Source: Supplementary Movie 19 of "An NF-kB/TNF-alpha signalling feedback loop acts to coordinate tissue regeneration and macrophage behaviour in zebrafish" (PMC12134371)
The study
The authors cut the tailfin of living, anaesthetised zebrafish larvae, film macrophages, and test what NF-kB, TNF-alpha and its receptors do in their response.

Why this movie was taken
By its number, it shows a larva not injected with CRISPR reagents (tnfrsf1b intact) and treated with 2.5 mM BMS-345541, an inhibitor of IKK2 in the NF-kB pathway. It is compared with untreated larvae and with larvae given Cas9 and tnfrsf1b guide RNAs. Red should be mCherry in macrophages (fms:gal4; UAS:NfsB-mCherry). Single panel, one colour, 18 frames; the clock is hours:minutes, 00:00 to 03:41, about 13 min per frame if evenly spaced. Scale bar 50 µm. Unsure: the listing says magenta cells and injury at the bottom, but the file is red, no label marks the wound, and its orientation may differ. The movie numbering is inconsistent, so the treatment could be that of a neighbouring movie.

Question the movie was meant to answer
How do macrophages move, in speed and direction, in the hours after a tailfin cut under this treatment?

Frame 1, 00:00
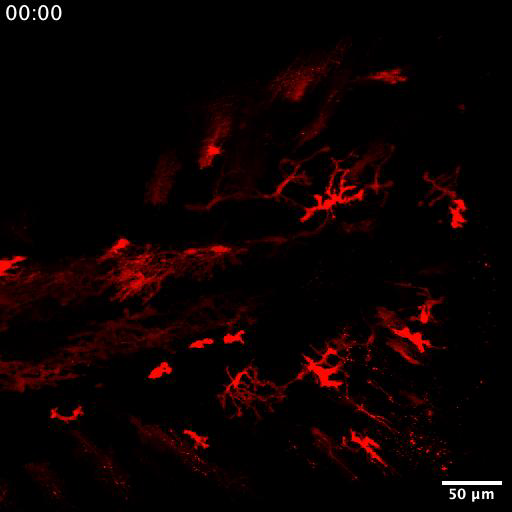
The system is the injured tail of a zebrafish larva, where resident macrophages patrol the fin fold and caudal tissue. In other larval fin-fold wounds, calcium signalling is needed to recruit macrophages, whereas reactive oxygen species are needed for their inflammatory activation but not their recruitment (PMC8032883); once there, macrophages clear debris and release cytokines. IKK2 normally triggers degradation of IκB, freeing NF-κB to enter the nucleus and switch on genes including TNF-α, which can signal through Tnfrsf1b. If the treatment label is right, BMS-345541 blocks that step with the receptor gene intact, testing whether macrophage speed and direction depend on it. The mCherry marks fms-expressing cells, not NF-κB or TNF-α activity.

About a dozen or more bright cells, probably macrophages, are scattered from the trunk into the fin. Some are compact or short and lobed, as migrating macrophages often are; others extend branched arms, suggesting they are probing or resident. The dimmer lacy network along the trunk, and perhaps some large branched cells, may be xanthophores, which fms reporters also label (PMC4596833). Faint streaks fan through the fin, probably cells aligned with its fibres. Distal puncta could be cell fragments. Several bright cells already lie distally, but the wound is unmarked, so one frame cannot tell recruitment from residence.

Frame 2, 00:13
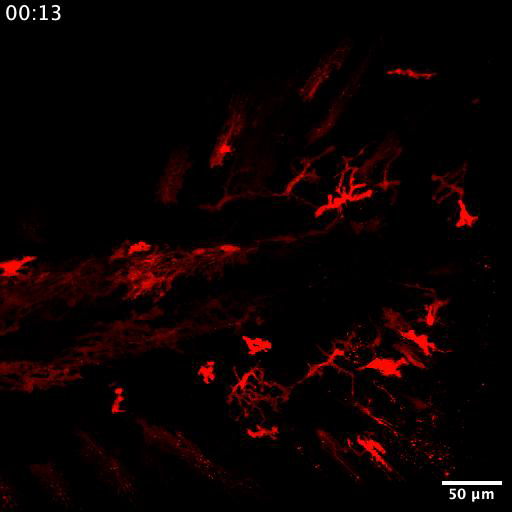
Several ventral-fin macrophages are crawling toward the distal tail, while the branched network stays put. The whole tail drifts distally by roughly 5–10 µm; after allowing for that, the likeliest matches put these cells some 30–45 µm further on in 13 minutes, about 2–3.5 µm/min. One lobed macrophage has left a dim branched cell behind, so those arms belonged to a stationary cell beneath it, probably a xanthophore, and were not its own probing extensions as I suggested.

Actin-driven protrusion and rear contraction probably power this movement. The shared heading fits attraction to a distal wound, though one interval cannot exclude chance. Two compact cells near the trunk may now touch, since one larger, perforated shape lies just distal to them. Other macrophages only reshape, such as the distal cell that becomes triangular. If the inhibitor label is right, IKK2 blockade does not abolish crawling; judging any slowing needs the untreated larvae.

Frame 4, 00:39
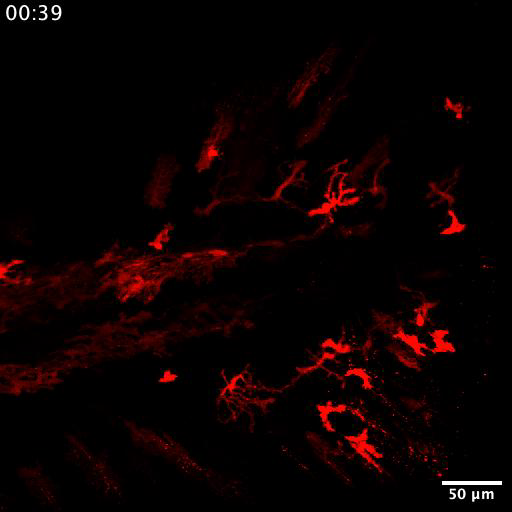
Ventral-fin macrophages keep streaming toward the distal tail, and the fin beside the trunk empties behind them: of the three or four compact cells there, only one remains. Stationary branched cells show that the tail itself slid back about 10 µm, so this advance is real. The likeliest matches give steps of 20–60 µm per 13 minutes, roughly 1.5–4.5 µm/min, although crossing paths leave some identities uncertain. The perforated cell seen at 00:13 probably was two macrophages in contact, since an extra separate cell then appeared nearby; they touched rather than fused.

A large ventral macrophage has probably joined the distal cluster, where it and its neighbours now mostly reshape in place. Such slowing could mean arrival near the wound, debris uptake or a physical barrier. The distal dorsal macrophage shortens as it crawls distally and ventrally, while another leaves the trunk network for the dorsal fin. Sustained shared direction makes chance less likely; if IKK2 is inhibited, directional migration persists.

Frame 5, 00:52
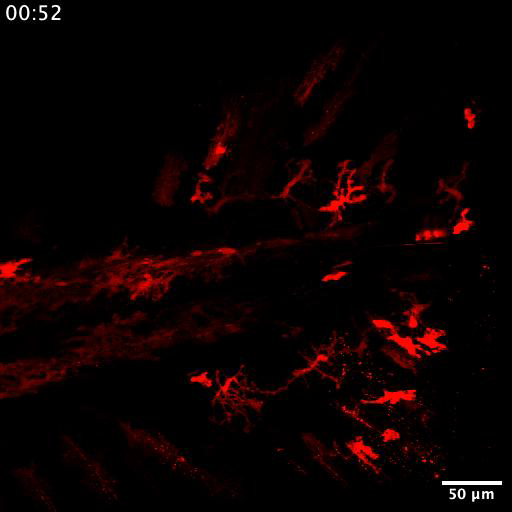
Recruitment continues along the ventral fin, and the macrophages lead with one side as they converge on the distal cluster. Fixed branched cells show the dorsal tissue shifting distally about 7 µm and the ventral tissue slightly back, so these moves are real. The macrophage overlying the ventral branched cell has left it and probably joined the cluster as the elongated cell at its proximal edge. Two others probably became the stretched cell and the compact one below, with uncertain identities. The trailing cell follows by about 30 µm. Likely steps of 30–55 µm suggest 2.5–4 µm/min, with no slowing since 00:39.

Cluster members stay and put out ragged protrusions, consistent with local probing or debris uptake. The macrophage that left the trunk has probably moved nearly 50 µm, more dorsally than distally, so not every path points at one distal source. Two bright bodies appear near the midline; their banded or doubled outlines suggest movement during scanning, perhaps in a vessel, so I would not track them yet.

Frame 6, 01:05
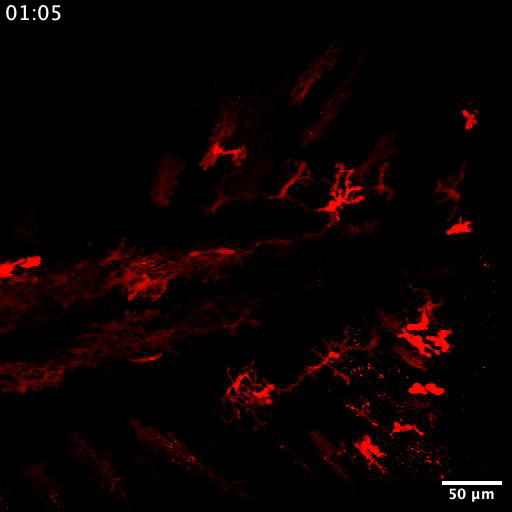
Recruitment and local activity now overlap: late-arriving macrophages still crawl distally and others set out from the trunk, while those already at the cluster mostly stop travelling. The ventral tissue moved distally about 8 µm. After allowing for that, the trailing macrophage has probably advanced 40–45 µm (a little over 3 µm/min) onto the fixed branched cell, crossing it as an earlier one did. The elongated cell has likely gone only about 20 µm and now forms two rounded lobes joined at a narrow waist: two touching macrophages, one constricted cell, or possibly a division. The macrophage at the cluster's proximal edge has moved in against its neighbours. The most ventral bright cell, drawn out along the fin fibres, merely drifts with the tissue, as it has since the start, and may be a fixed fin cell rather than a macrophage.

On the proximal dorsal trunk a macrophage begins to emerge from a bright mass, and a thin crescent-shaped cell appears along the ventral trunk. The macrophage that left the trunk earlier has probably moved another 40–45 µm, dorsally and distally, onto a fixed bright streak in the fin, so its course is turning partly toward the tail tip. Both midline bodies are gone, supporting cells passing through, perhaps in a vessel.

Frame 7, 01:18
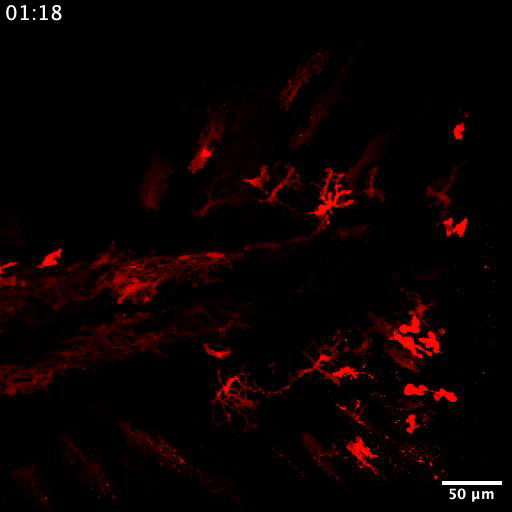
Recruitment continues, because new macrophages from the trunk are now moving distally. Fixed branched cells show the tail slipping back roughly 7–10 µm, so real advances are larger than they look. The trailing macrophage has left the lacy branched cell and is probably the ragged one now beside the next. If so, it covered about 75 µm, nearly 6 µm/min and the fastest step yet. The crescent-shaped cell along the ventral trunk probably went about 70 µm, though either match could instead be a cell entering focus.

The two-lobed body has drawn apart, its distal part advancing about 16 µm, with a thin strand still spanning most of the gap. Touching macrophages parting, a division, or one cell being drawn out could each leave such a strand. Dorsally, the trunk-derived macrophage has probably turned distally and ventrally, moving some 30 µm off the fixed fin streak it had overlapped. Behind it, the macrophage emerging from the proximal dorsal trunk has detached and crawled about 25 µm along the trunk edge, close to 2 µm/min. Cluster members mostly reshape, consistent with local retention. If IKK2 is inhibited, fast directed crawling persists.

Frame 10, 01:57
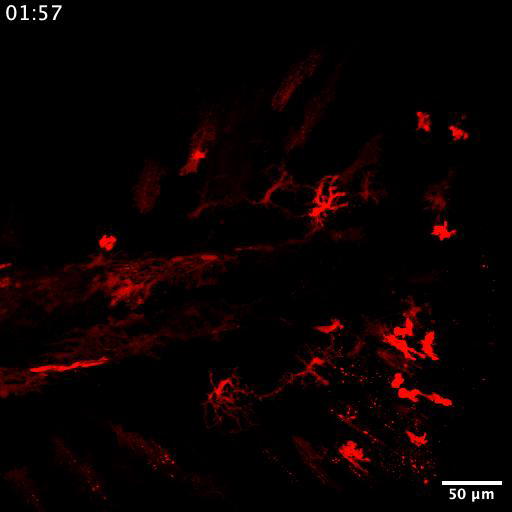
Recruitment now reaches the dorsal as well as the ventral distal fin. The trunk-derived macrophage probably crossed the dorsal fin in three similar steps of about 50 µm, roughly 4 µm/min, and stopped some 30 µm from the macrophage already there. This answers my 00:52 doubt: its dorsal course was a route to the distal fin, consistent with cues along a broad cut edge. A second dorsal macrophage follows as far as the trunk edge, advancing nearly 50 µm by 01:44, then pausing and rounding up.

The crescent-shaped cell probably advanced about 100 µm, but in bursts: a fast step, a pause while it flattened into an arc, then another run, as if reorganising its protrusions. The ragged macrophage left its branched neighbour and probably took a curved path to the strand-linked pair. That strand persists and thickens, so the two halves never clearly part; two tethered macrophages, an unfinished division and one drawn-out cell all remain possible.

Along the ventral trunk, a newly arrived cell holds its rear and stretches to about 65 µm, perhaps squeezing beside a vessel. Most cluster cells stay and reshape. If IKK2 is inhibited, directed recruitment still continues near two hours.

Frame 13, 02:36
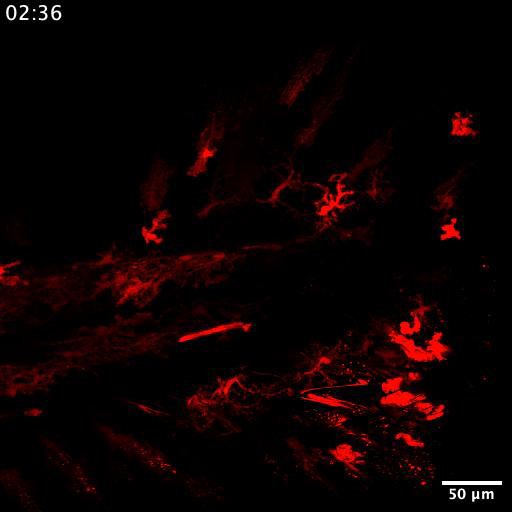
Recruitment and local aggregation now run together, with late macrophages still travelling distally while earlier arrivals make contact. The stretched cell along the ventral trunk advanced about 110 µm in three fairly steady steps, nearly 3 µm/min after allowing for tissue drift. Its rear kept pace and it stayed about 60 µm long, so it is not merely anchored and stretching as at 01:57; it is probably crawling through a narrow path beside a vessel or muscle, too slowly for free blood flow.

The crescent-shaped cell moved roughly 40 µm by 02:10 and merged visually with the ventral cluster, where two neighbours now touch. In the strand-linked ventral pair, the distal half, still smooth at 02:10, is beaded into several lumps by 02:23, perhaps the start of a breakup; tissue movement blurs it at 02:36. Dorsally, the two distal macrophages met and now form one lobed body, probably by contact or overlap, though fusion or engulfment cannot be excluded. The second dorsal macrophage, rounded beside the trunk, sent out a long dorsal process, withdrew it, then moved about 30 µm distally: probing before migrating.

The new ventral wedge-shaped streaks are probably movement during scanning, not arrivals. If IKK2 is inhibited, directed crawling persists beyond 2.5 hours.

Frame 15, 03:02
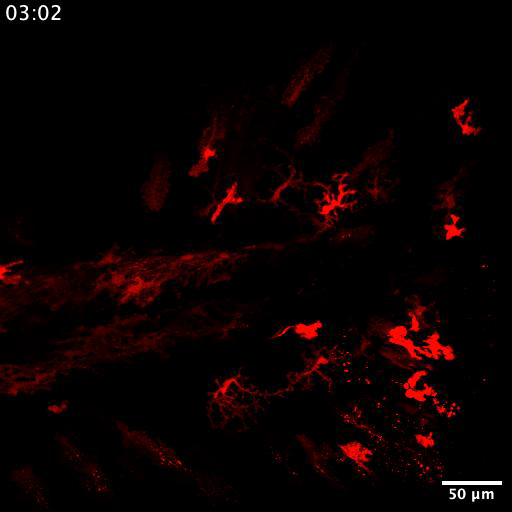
A distal macrophage, or half of one, breaks up while recruitment continues. The beaded half of the ventral pair becomes a group of about ten separate round bodies, mostly 2–4 µm across, staying beside the half that remains whole. This resembles the fragmentation of a dying cell, although shedding or tearing of a drawn-out cell part could look the same, and no death marker is present.

The stretched ventral cell first bends into a gentle S, then gathers into a compact body trailing a thin tail. Its rear advances about 80 µm and its front about 60 µm, so rear retraction is outpacing protrusion at roughly 2–3.5 µm/min. This strengthens the idea of a narrow path along the trunk: the cell probably rounds up on reaching roomier fin tissue.

The dorsal macrophage that had probed before moving now commits. It apparently elongates along the trunk edge, then turns dorsally and distally, covering about 50 µm in the second step (4 µm/min), onto a dim branched cell.

The ventral wedge-shaped streaks vanish at once, supporting scan-time movement. Other cluster macrophages mostly reshape in place. The lobed dorsal body becomes a thin-waisted crescent, making contact more plausible than fusion, though unproven. If IKK2 is inhibited, crawling and steering persist at three hours.

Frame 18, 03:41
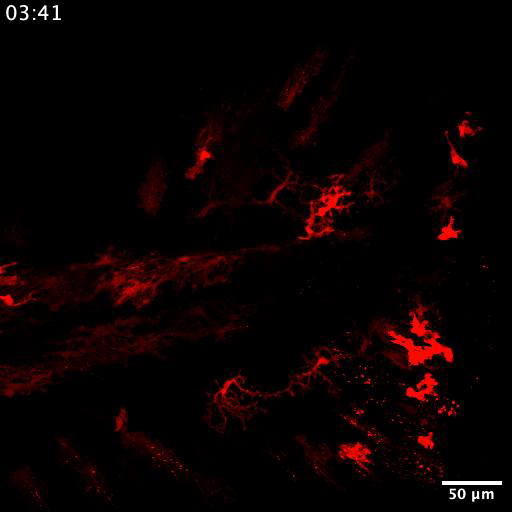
Recruitment ends the movie still active, while cells already in the distal fin interact and rearrange. The late ventral macrophage, now clear of the trunk, covers about 35 and then 20 µm per 13 minutes after allowing for drift, and probably merges visually with the ventral cluster, where it can no longer be told from its neighbours. The round fragments beside the ventral pair stay grouped to the end and do not re-form a cell, so the breakup lasts; no neighbour visibly clears them. The dorsal macrophage leaves the dim branched cell at roughly 2.5–3 µm/min, reaches the brighter one and slows, becoming a looped shape along its ventral side; it may be probing or wrapping around it.

The distal dorsal crescent pulls apart into two cells, one stretching ventrally with a thin process. Two macrophages met there and two leave, which supports prolonged contact and argues against fusion, engulfment or division. A small cell in the proximal ventral fin pauses, then advances in two steps of about 25 µm, and another appears at the proximal trunk.

If IKK2 is inhibited, it does not abolish directed crawling or distal accumulation; whether it slows or redirects them needs the untreated and tnfrsf1b-guide larvae.

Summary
Damage signals at a cut fin normally draw macrophages in by actin-driven crawling; at the wound they clear debris and release cytokines. Here mCherry-labelled cells, probably macrophages, travel from the trunk and proximal fin toward the distal fin, while branched cells, probably xanthophores, stay put. From 00:00 to 00:52 the ventral fin beside the trunk largely empties as compact cells converge distally. From 01:05 early arrivals mostly stop travelling and reshape, consistent with retention at a wound, but recruitment continues. One macrophage leaves the dorsal trunk and reaches the distal dorsal fin by 01:57; a second sets out from the dorsal trunk at 01:05, pauses, then crosses part of the dorsal fin. A stretched cell crawls along the ventral trunk from 01:57 to 03:02. Between 02:23 and 03:02 part of a strand-linked ventral pair breaks into round fragments that remain to the end. By 03:41 the macrophages stand near a common distal front, in ventral clusters and a smaller dorsal group, which suggests, without proving, that the cut edge lies there. The marker shows position and shape, so NF-κB and TNF-α activity remain unseen.

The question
The movie answers this partly. Travelling macrophages move mainly distally at about 2–4 µm/min, with pauses, detours and one uncertain step near 6 µm/min; settled cells barely travel. Frames 00:00 to 00:39 show ventral recruitment, 00:39 to 01:57 the dorsal route, 02:36 to 03:02 late arrival, and 03:41 the accumulation. These are estimates from hand-matched cells at 13-minute intervals, with tissue drift and crossing paths. If BMS-345541 was present and effective, IKK2 inhibition did not abolish directed crawling. A rough automatic comparison with the paper's companion movies, one larva each, shows no obvious slowing: the median moving step is about 2 µm/min here, and 1.7 and 2.0 µm/min in the larvae labelled untreated and tnfrsf1b-guide. This is not a test of the drug. Whether it changed speed or direction needs replicates, a marked wound, confirmed treatment and equal frame intervals.

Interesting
First, the distal half of a strand-linked ventral pair turns beaded (02:23), then becomes about ten round bodies, mostly 2–4 µm across (02:49–03:41). It may be a macrophage dying near the wound, or a drawn-out part being shed. I am confident of the breakup, less of the cause; a caspase or annexin V reporter and faster imaging would test it.

Second, one ventral macrophage keeps a length near 60 µm while advancing (01:57–02:36), then gathers into a compact body (03:02). It may be squeezing along a vessel or muscle boundary. I am moderately confident of the shape change, less of the cause; a vessel reporter and faster three-dimensional imaging would test it.

Third, two distal dorsal macrophages meet and later part (02:10–03:41). Contact could exchange material or trigger repulsion that spreads cells along the wound. I am fairly sure they met and separated, since two are seen before and after; mosaic colour labelling would show whether anything is exchanged.

Fourth, migrating macrophages repeatedly pass over branched, probably xanthophore, cells, and one loops beside such a cell at 03:41. Overlap in projection is not contact, so confidence is low; two-colour imaging and xanthophore ablation would help.

